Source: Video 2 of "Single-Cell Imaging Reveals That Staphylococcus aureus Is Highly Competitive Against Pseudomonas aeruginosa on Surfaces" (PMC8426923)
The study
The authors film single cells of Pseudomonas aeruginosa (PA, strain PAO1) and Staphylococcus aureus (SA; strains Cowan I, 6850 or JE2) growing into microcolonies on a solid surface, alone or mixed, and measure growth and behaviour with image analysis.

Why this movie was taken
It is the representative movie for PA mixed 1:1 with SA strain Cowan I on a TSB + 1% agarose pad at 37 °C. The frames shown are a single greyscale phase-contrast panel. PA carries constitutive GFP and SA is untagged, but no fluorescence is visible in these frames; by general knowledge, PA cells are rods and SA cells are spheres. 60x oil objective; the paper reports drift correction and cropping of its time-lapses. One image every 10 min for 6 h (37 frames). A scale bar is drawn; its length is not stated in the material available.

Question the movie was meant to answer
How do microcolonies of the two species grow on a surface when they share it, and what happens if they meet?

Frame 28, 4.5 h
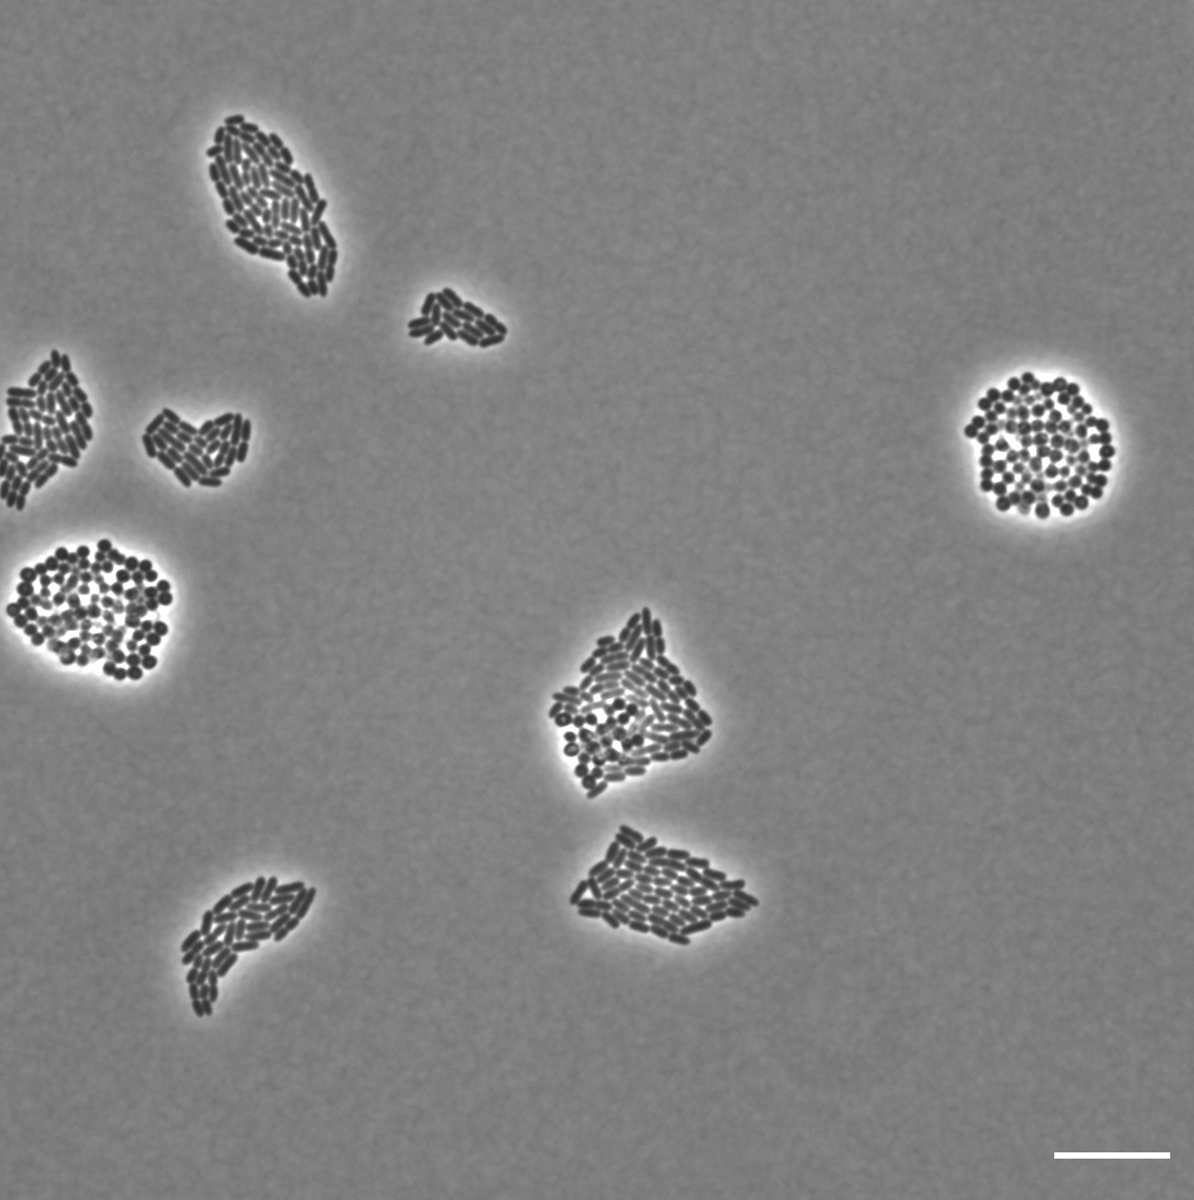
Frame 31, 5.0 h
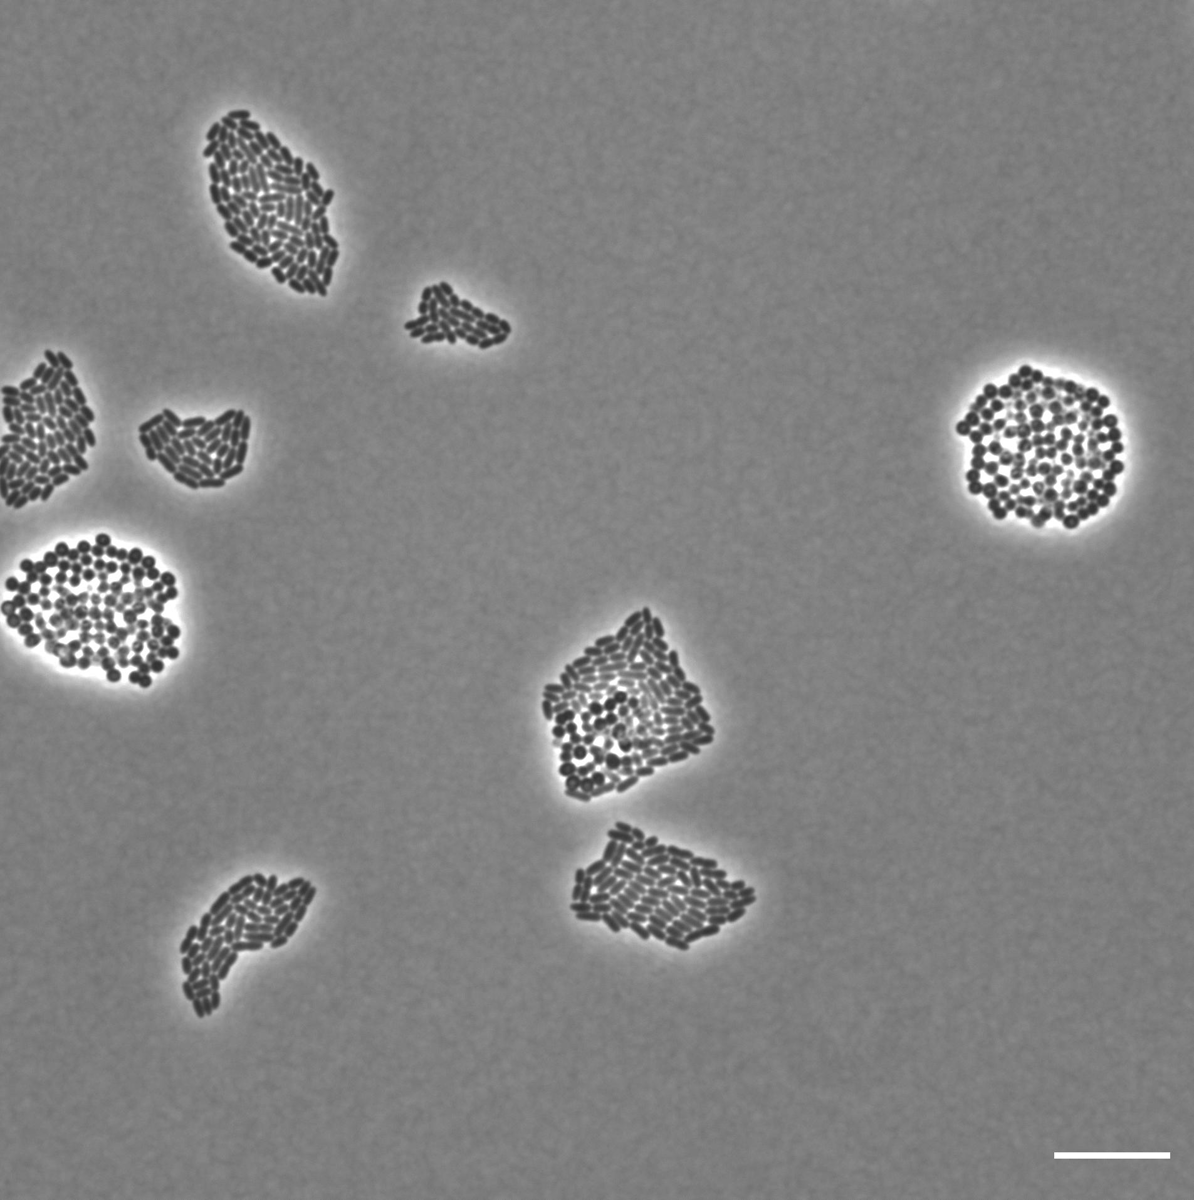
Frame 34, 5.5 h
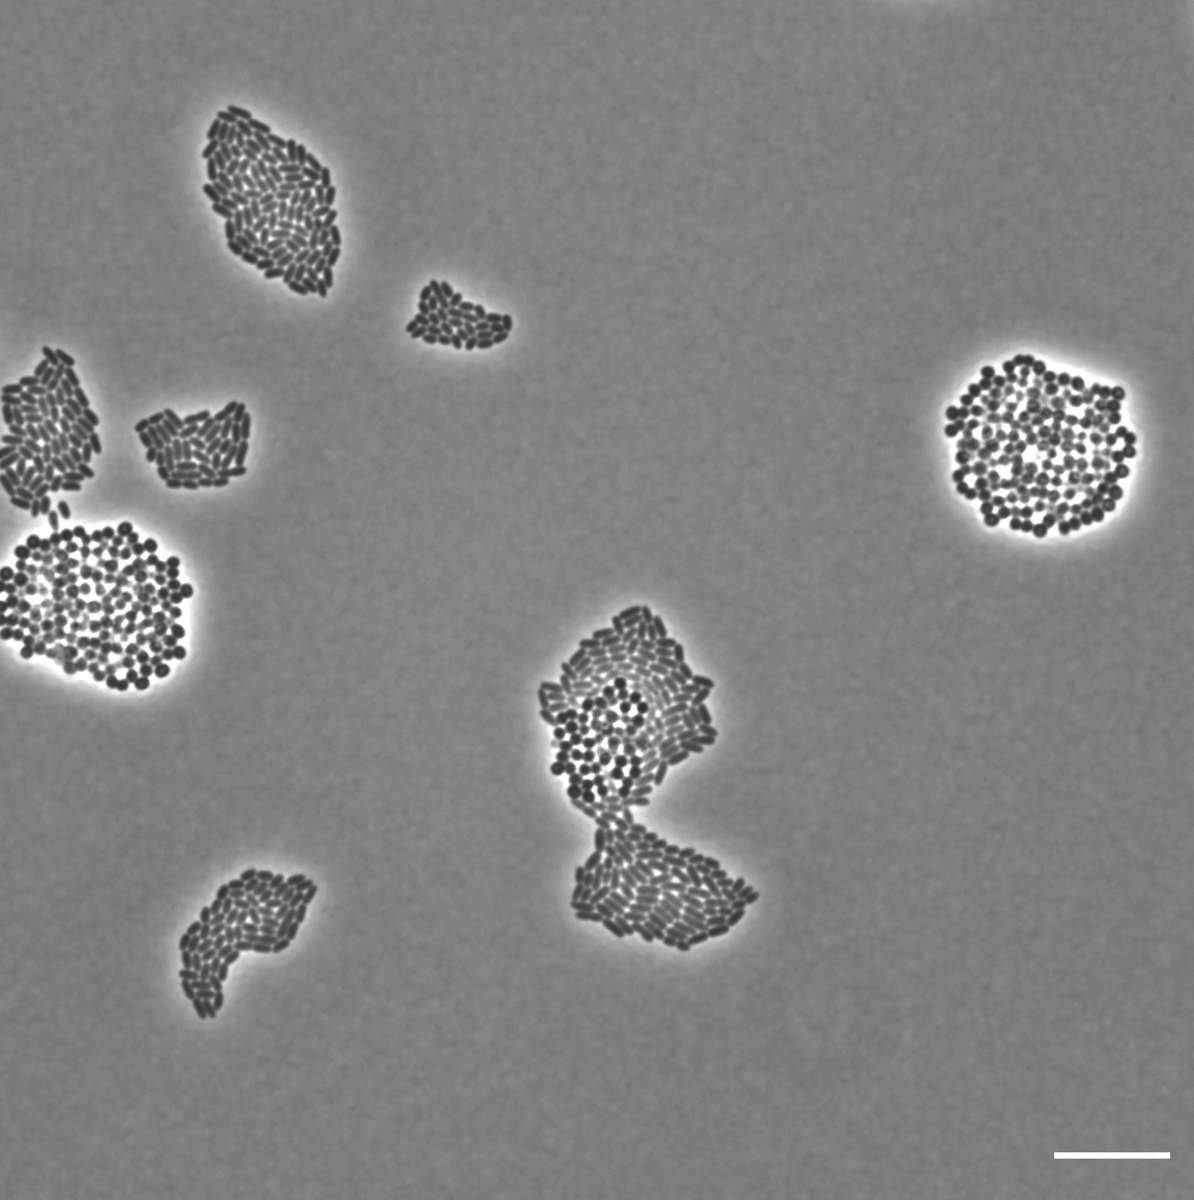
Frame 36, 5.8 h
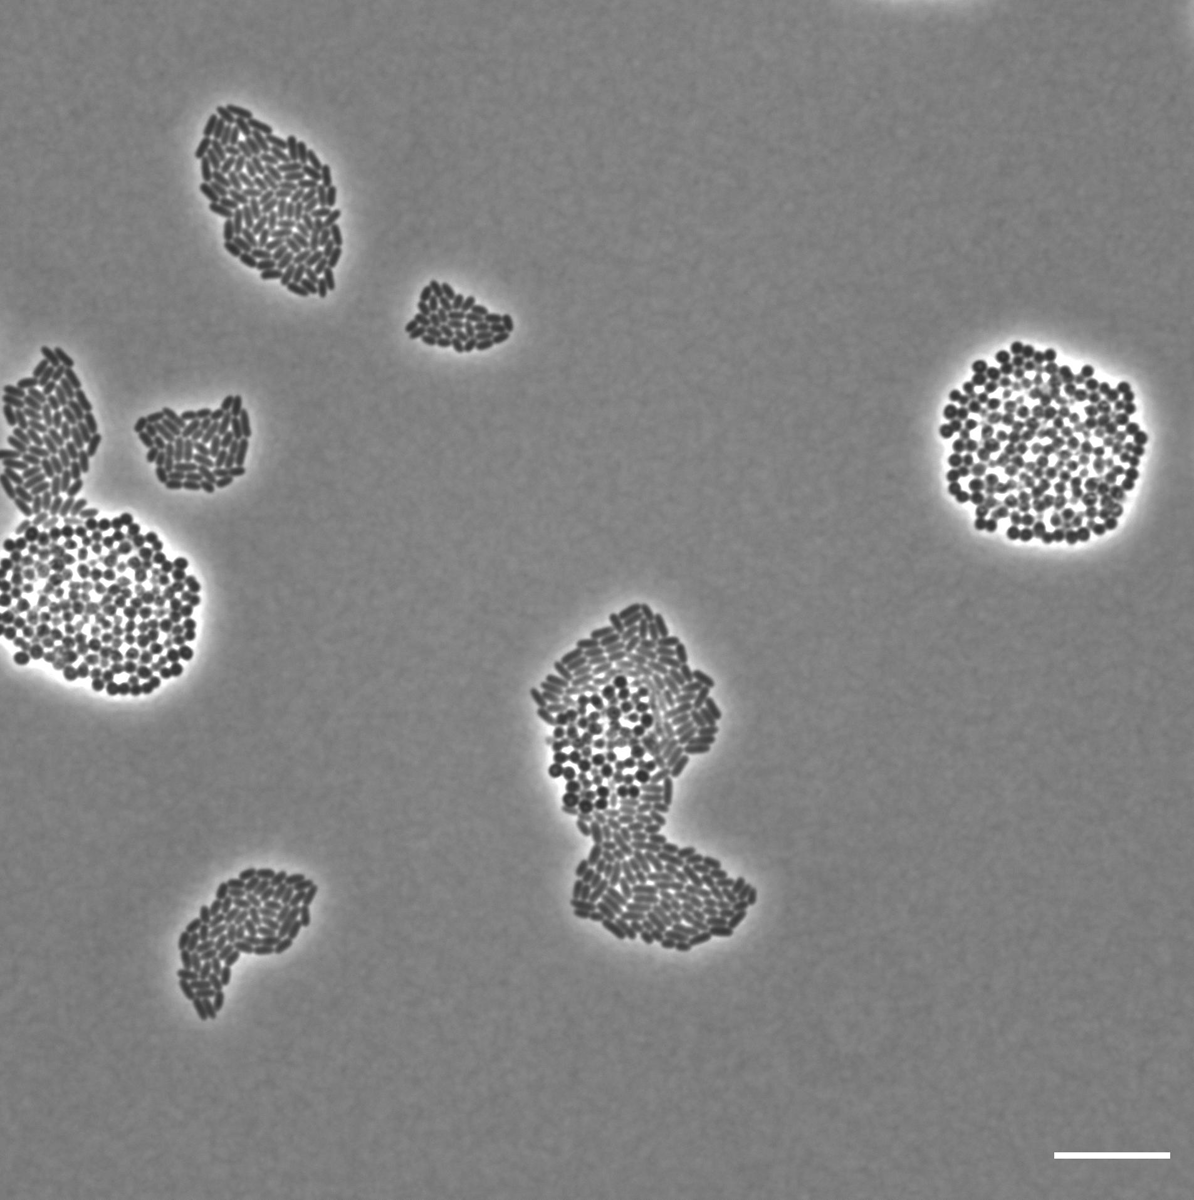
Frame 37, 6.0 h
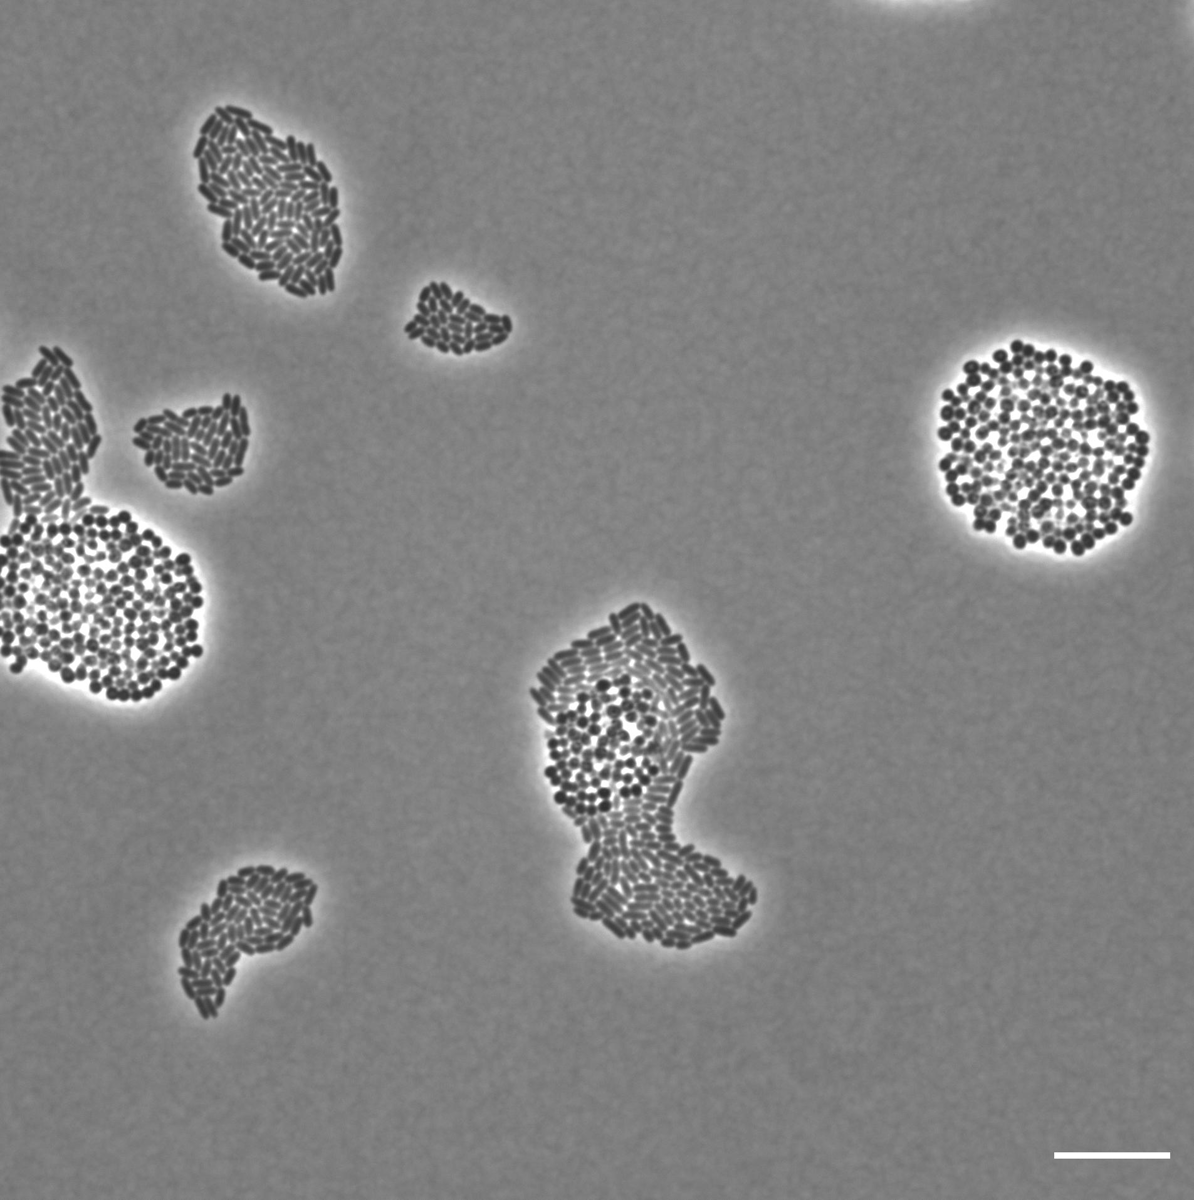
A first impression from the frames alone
Rod colonies bridge to neighbours abruptly, perhaps at a critical gap of about one to one and a half cell lengths. Seen: a rod lies in the first gap at 5.2 h and a neck follows by 5.3-5.5 h. The left-edge raft is closed at 5.3 h, but loose rods span its gap at 5.5 h. Both gaps are about one to one and a half short-rod lengths wide just before the jump, by eye. The left-edge raft and the heart-shaped raft end only slightly farther apart and never bridge. Rafts then gain only a few per cent in area per frame, so growth alone cannot fill the gaps. Inference: a distance-triggered process acts, such as fluid films under tented agarose merging and drawing cells in, or pili reaching a neighbour. A neck between two rafts of rods filmed alone argues that cocci are not required, but not that they have no effect.

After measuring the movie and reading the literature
Rod cells cross small gaps between neighbouring colonies
In 8 of 10 colony contacts looked at by eye in four movies, rod-shaped Pseudomonas cells turned or stood loose in the last one to three micrometres between two colonies within ten minutes, including 3 of 3 contacts between colonies of Pseudomonas alone, but growth has not been ruled out as the cause.

Growth is not excluded, and no fixed critical gap exists in these data. What is seen is narrower: just before two flat colonies join, rods at the closest point turn into the gap, and in the main movie some stand loose in it.

Between the mixed colony and the raft below, the gap is 2.96 µm at frame 31; a loose rod lies in it at frame 32 and a neck exists at 33. Between the left raft and S. aureus the gap is 2.96 µm at frame 33, and two detached rods cross it at 34. An earlier contact, frames 15-16, puts a rod beside the cocci in one frame.

By eye, 8 of 10 contacts in four movies look like this, including 3 of 3 between Pseudomonas rafts filmed alone, so S. aureus is not required. Two contacts look like ordinary growth. The scoring was unblinded.

The numbers pull both ways. New cell area at the closest point reached 3.95 and 3.24 µm² in the jump frames, against at most 0.31 µm² at an unbridged gap. But rafts make more than enough cell area. Free edges advance up to 1.05 or 1.54 µm per frame depending on exclusions, so two edges over two frames could just close gap A. In Movie S1 the late jump lies within its own free-edge range. The proposed negative, the heart-shaped raft, reaches 3.04 µm only as filming ends, and an S1 gap stayed open at 1.57 µm.

The cause is untested. Joining liquid rims is my leading guess (about 40%); pili (30%) and growth with buckling (25%) remain. A halo test for fluid was inconclusive. Pilus mutants, fast imaging and a count of detached rods at free edges are missing.

The paper counts 'grows around' against 'overgrows', finds raised growth directionality with S. aureus, and says it could not resolve cell-cell interactions. Its Movie S2 analysis shows one raft gaining about 14 cells as its neighbour loses about 11 at the step when the neck forms, probably relabelling at the join. I saw no description of bridging. The nearest opened paper, PMC6910820, shows pilus-dependent exit of cells from rafts near S. aureus; what remains as new is the same look between Pseudomonas rafts, from three contacts in one movie.

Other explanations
Type IV pili, about 30%. For: pilA-dependent exit of single cells from rafts near S. aureus (PMC6910820; PMC11389416). Against: no evidence of motility-mediated interaction in this laboratory's later pad assay. May act together with fluid.
Growth and buckling, about 25% (raised from 15% after). For: enough biomass, free-edge maxima close to what is needed, S3 14-15 and S4 top contacts. Against: detached rods; localised new cell area. I did not count detached rods at free edges, a control still missing.
S. aureus-specific attraction as sole cause, under 5%: 3 of 3 contacts in S1 have no S. aureus.
Artefact, under 2%: single rods are resolved and distant outlines overlay between frames. Ten-minute sampling does exaggerate abruptness.

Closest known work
Nearest: PMC6910820 (opened by keyword): near S. aureus, P. aeruginosa cells exit rafts, move to the cocci and surround them; exit needs pilA. Same: single cells leave a raft before contact. Left as new: the same look at 3 of 3 contacts between Pseudomonas-only rafts in one movie, with gaps of about 1-3 µm.
PMC11389416 (opened by keyword): pilus-driven approach and invasion; pilA cells still grow up against cocci.
PMC11445780 (opened by keyword): same laboratory; contact treated as physical pushing, merging as a segmentation issue; no bridging found in passages read.
PMC8426923 (source): see above.
Not opened, abstracts only: PMC4616241 (surface tension bounds B. subtilis swarms), PMC5856753 and PMC6180060 (mechanics of single rod colonies).

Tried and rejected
Automatic merge detection: fragments inside coccal colonies, so pairs were hand-picked. Halo model for fluid: inconclusive. First free-edge null: contaminated by cocci and colonies entering the field. Nulls in checks differ with exclusions (main maximum 1.05 against 1.54 µm); both reported. S1 null in a check has values of 2.17 and 3.68 µm from one raft with specks beside it at frame 35; leaving it out in a check still gives 3.33 and 3.06 µm from the already joined colony. Early contacts: free edges then reach 1.49 µm (main) and 2.19 µm (S1) per frame, so S1 21-22 (2.40 µm) and main 15-16 (2.43 µm) are not discriminating by distance alone. For other movies, free-edge maxima: S3 1.33 and 0.94 µm, S4 0.88 µm, but their contacts were not matched to these. S4 top pair could not be tracked. Filled areas after merging (frames 35-37) ignored.

